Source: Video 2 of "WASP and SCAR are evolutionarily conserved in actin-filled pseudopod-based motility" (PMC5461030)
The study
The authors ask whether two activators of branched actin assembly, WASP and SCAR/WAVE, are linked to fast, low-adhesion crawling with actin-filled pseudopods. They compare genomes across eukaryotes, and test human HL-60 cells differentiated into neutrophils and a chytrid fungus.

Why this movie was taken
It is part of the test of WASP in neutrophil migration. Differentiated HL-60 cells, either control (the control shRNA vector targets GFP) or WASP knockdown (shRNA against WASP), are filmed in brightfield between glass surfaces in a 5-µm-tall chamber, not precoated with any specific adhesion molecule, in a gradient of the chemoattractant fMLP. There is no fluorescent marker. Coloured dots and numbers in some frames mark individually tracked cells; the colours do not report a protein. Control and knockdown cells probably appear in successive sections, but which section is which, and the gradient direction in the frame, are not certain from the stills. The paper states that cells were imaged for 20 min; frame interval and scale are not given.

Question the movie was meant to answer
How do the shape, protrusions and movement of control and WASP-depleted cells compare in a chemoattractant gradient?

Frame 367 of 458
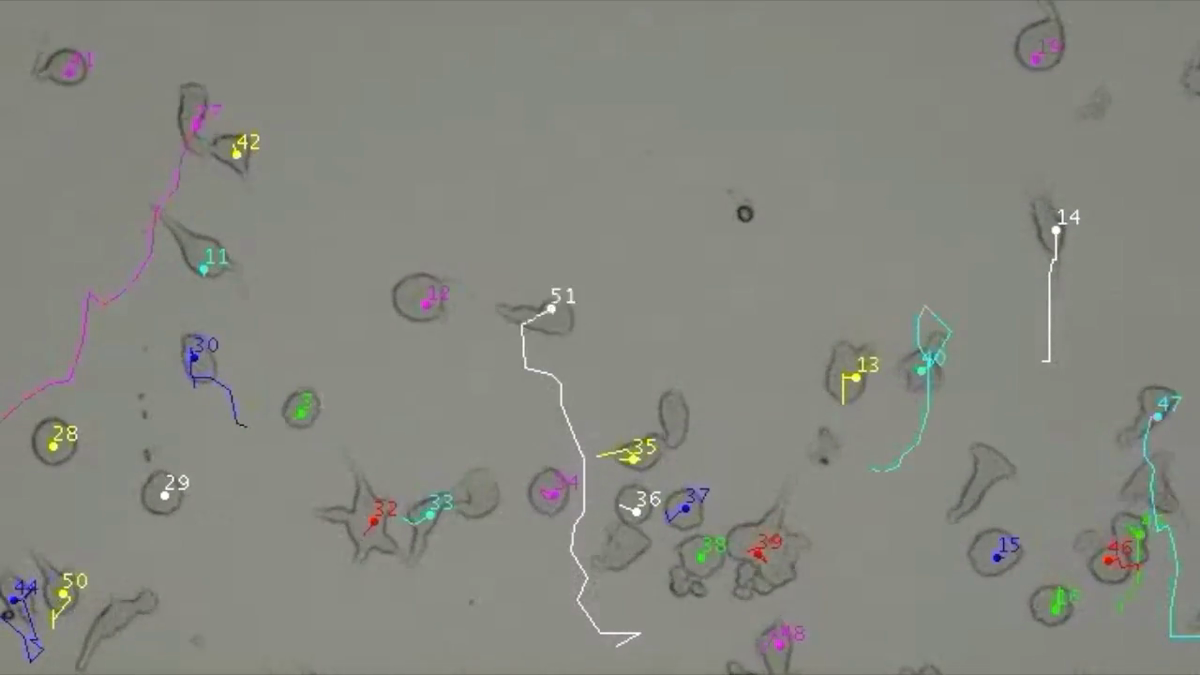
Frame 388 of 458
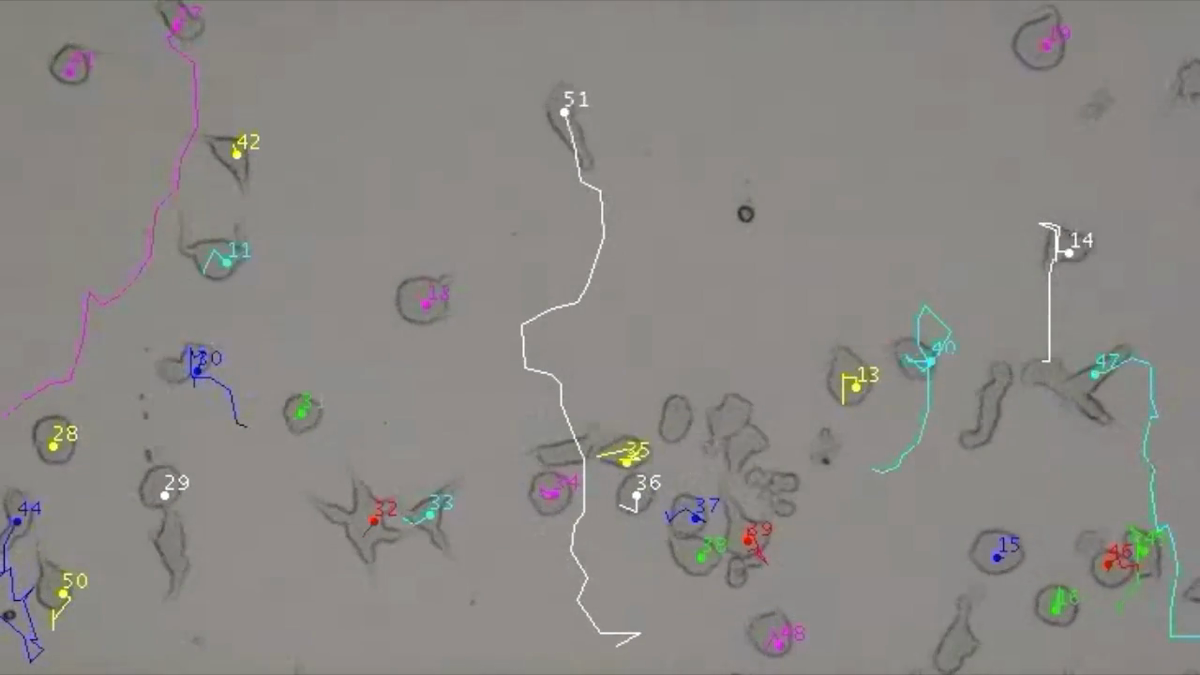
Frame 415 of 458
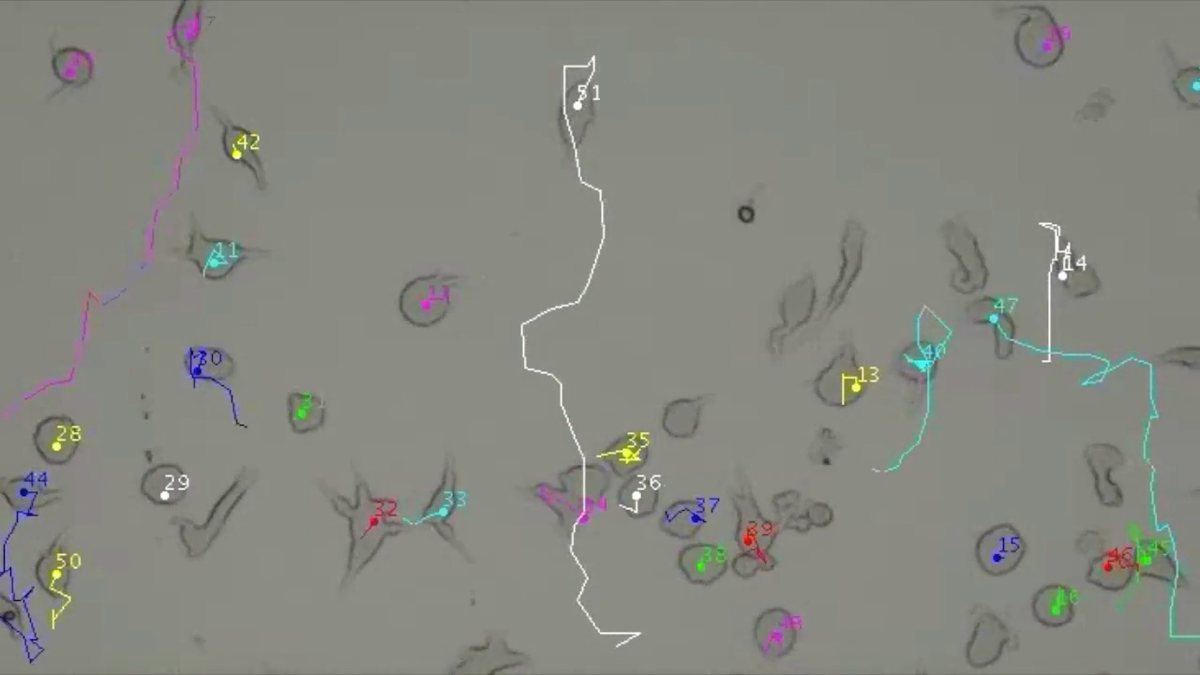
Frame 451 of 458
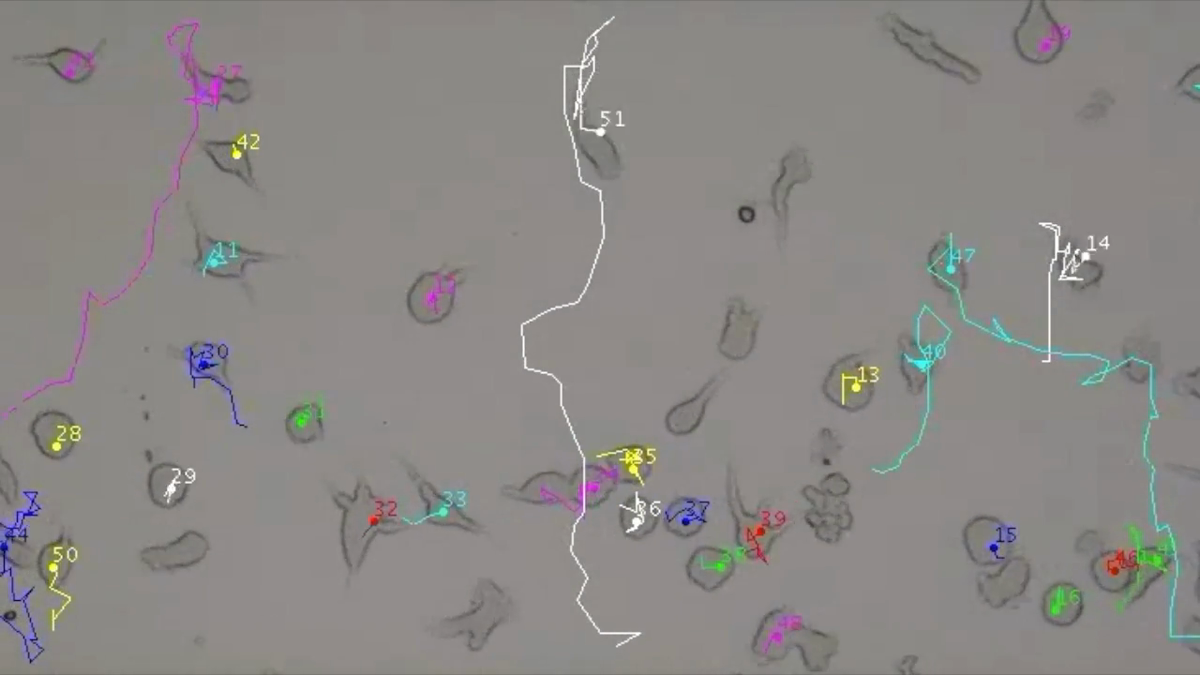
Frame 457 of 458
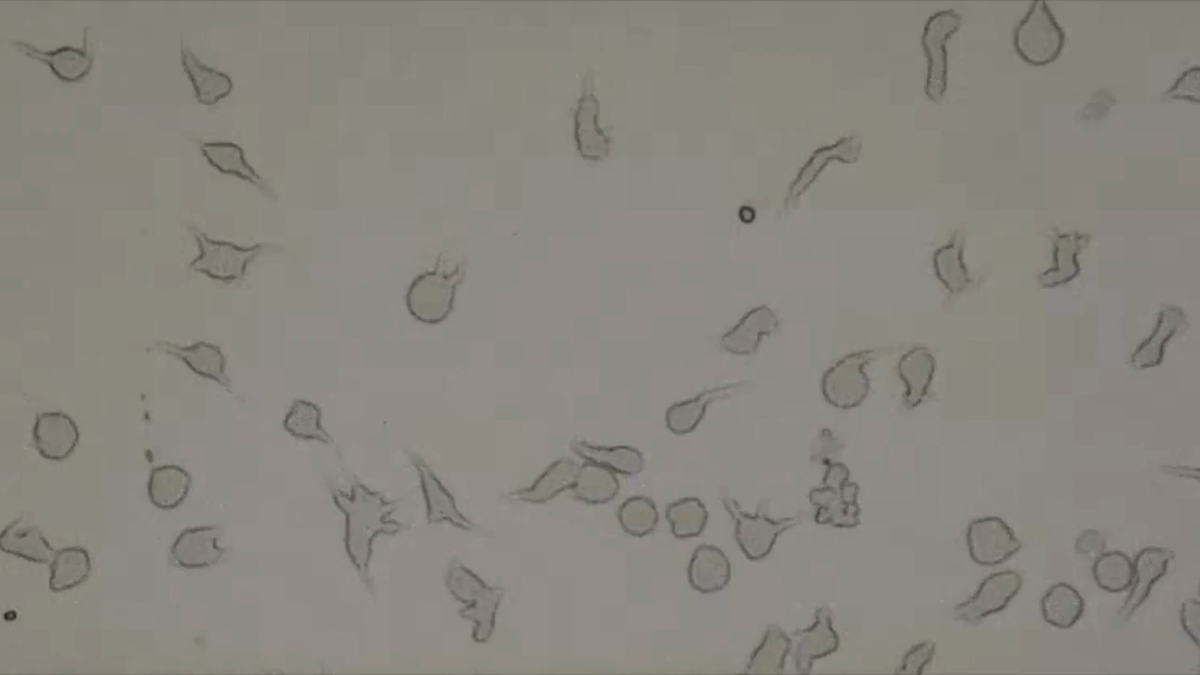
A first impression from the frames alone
Thin processes on non-travelling knockdown cells often point toward the open area, as if the cells sense direction but cannot follow it. By the end, the slender processes on the round bodies of 12, 13 and 19, both upper arms of 39 and the long process of the teardrop cell all point roughly toward the open area, which is also where most crawlers head. The bodies stay put. Exceptions exist: 41 points sideways, and 32 and 42 have several arms or opposed ends. Inference: fMLP sensing may still choose the site of protrusion while the step from a thin process to a broad, traction-bearing pseudopod fails. That would separate steering from propulsion more sharply than a lower migrating fraction does. Retained SCAR/WAVE or linear, formin-built actin could supply the processes; neither is labelled. The orientation is a visual impression, not a measured distribution, and the gradient direction is unconfirmed.

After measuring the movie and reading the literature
Stuck WASP-depleted cells' thin arms lean weakly up-gradient
In one field of WASP-depleted neutrophil-like cells, 10 of 13 stationary cells with thin arms had an average arm direction on the attractant side, but the lean is weak, tilted sideways, and cannot be told apart from a preference for empty space.

The deciding tests (uniform or reversed fMLP, more fields) cannot be run on this movie, and the one available attempt to separate attractant from empty space failed to do so.

Differentiated HL-60 cells crawl between glass plates toward fMLP, whose source is at the top. In the knockdown section many bodies stay put and carry slender processes: 13 of 15 stationary cells that I examined blind, against 1 of 6 stationary control cells. In the five cells the reader named, the processes protrude from a stationary body and are not tails. They wander: the process on 19 moves from lower right through up to left, 41 sweeps widely, and 32 and 33 have opposed arms.

Do they point up the gradient? Weakly. In rotated and flipped crops, 10 of 13 cell means lay on the source side. The mean component was 0.28 (two-sided p=0.051, one-sided 0.026), strongest at frame 400, and survived removal of any single cell. The automatic measure was also nominally positive over the whole section, and differed from stationary controls, though the control values include trailing tails. Against this, the mean direction was 47 degrees, with a bootstrap range that excludes straight up; the paper's own rhino cells gave only 0.17 (p=0.16); and the early frames gave no significant lean. Alignment with open space was 0.32, as strong as alignment with the source. Dropping the five named cells leaves nothing, but dropping the best five from random data would leave a negative value, so that does not refute the lean.

So the processes are seen; a weak lean is probable but not established, in 13 cells of one field; its cause and the proposed failure to build a pseudopod are untested.

The source paper describes the rhino shape, its dynamics and its immobility (Figs 2, 4, S2) but gives no process angles in what I read. The idea that WASP loss spares steering is in print: Ishihara and colleagues found directional protrusions in 91% of WASP-depleted macrophages against 95% of controls, and the source paper's Table S1 cites it. WAVE-null HL-60 cells likewise polarise Rac while making fingers under weak confinement. What would be new is only the neutrophil-like, immobile-cell instance, which needs angle measurements in all replicates with reversed and uniform fMLP.

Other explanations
1. Retained fMLP sensing with failed propulsion (0.35, one possible cause of the lean). For: lean toward the confirmed source; control automatic value opposite; intact sensing in WASP-deficient macrophages. Against: off-axis; not significant early.
2. Open space or neighbour avoidance (about 0.25). For: alignment with the direction away from neighbours is 0.32 (13 cells, p=0.011), as strong as alignment to source, 0.28. Against: the two directions overlap, so neither is singled out.
3. No lean: chance plus choice of examples and time (0.4). For: processes wander, multipolar cells, two-sided p=0.051, and five or more of 12 random cells would fall within 65 degrees of up in 45% of draws. Against: all-cell blind value. Dropping the five named cells leaves -0.02, but this is not evidence for this rival: removing the five most upward cells from random data would leave -0.31.
4. Trailing tails (below 0.05 for the five named cells): bodies stay while processes protrude. Tails can explain downward ones on former travellers such as 40 (inferred).
5. Passive flow (below 0.05): simultaneous opposite directions in the field.

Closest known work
PMC3261183 (Ishihara 2012, passages opened), nearest: protrusions toward a CSF-1 pipette in 91.1% of WASP-depleted versus 94.8% of control macrophages, and 89.7% of knockouts; sensing intact, persistence lost. Same: steering separated from sustained protrusion after WASP loss. What would be left as new: thin processes on immobile neutrophil-like cells in an fMLP gradient, only suggested here.
PMC6805013 (HL-60 confinement, passages opened): WAVE-null HL-60 under weak confinement (5-9 um) polarise Rac while making finger-like protrusions. Differs: WAVE, not WASP; uniform chemoattractant in the finger-protrusion passages.
PMC5461030 (source, passages opened): rhino shape and immobility, no angles.
PMC5800805 (abstract only): Dictyostelium SCAR/WASP double mutants form formin-induced filopods.

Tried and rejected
My first reading, that the lean is mostly produced by the five chosen cells, is withdrawn: the leave-five-out value (-0.02) lies above the -0.31 expected from random data. Automatic angles alone rejected because they miss faint processes on 12, 13, 19 and count debris at 29. Blind control angles could not be compared (1 of 12 crops with a process). Drift, repeated frames and tails checked. Blinding was imperfect: I had seen the cells, and the image border reveals cell 19's orientation.

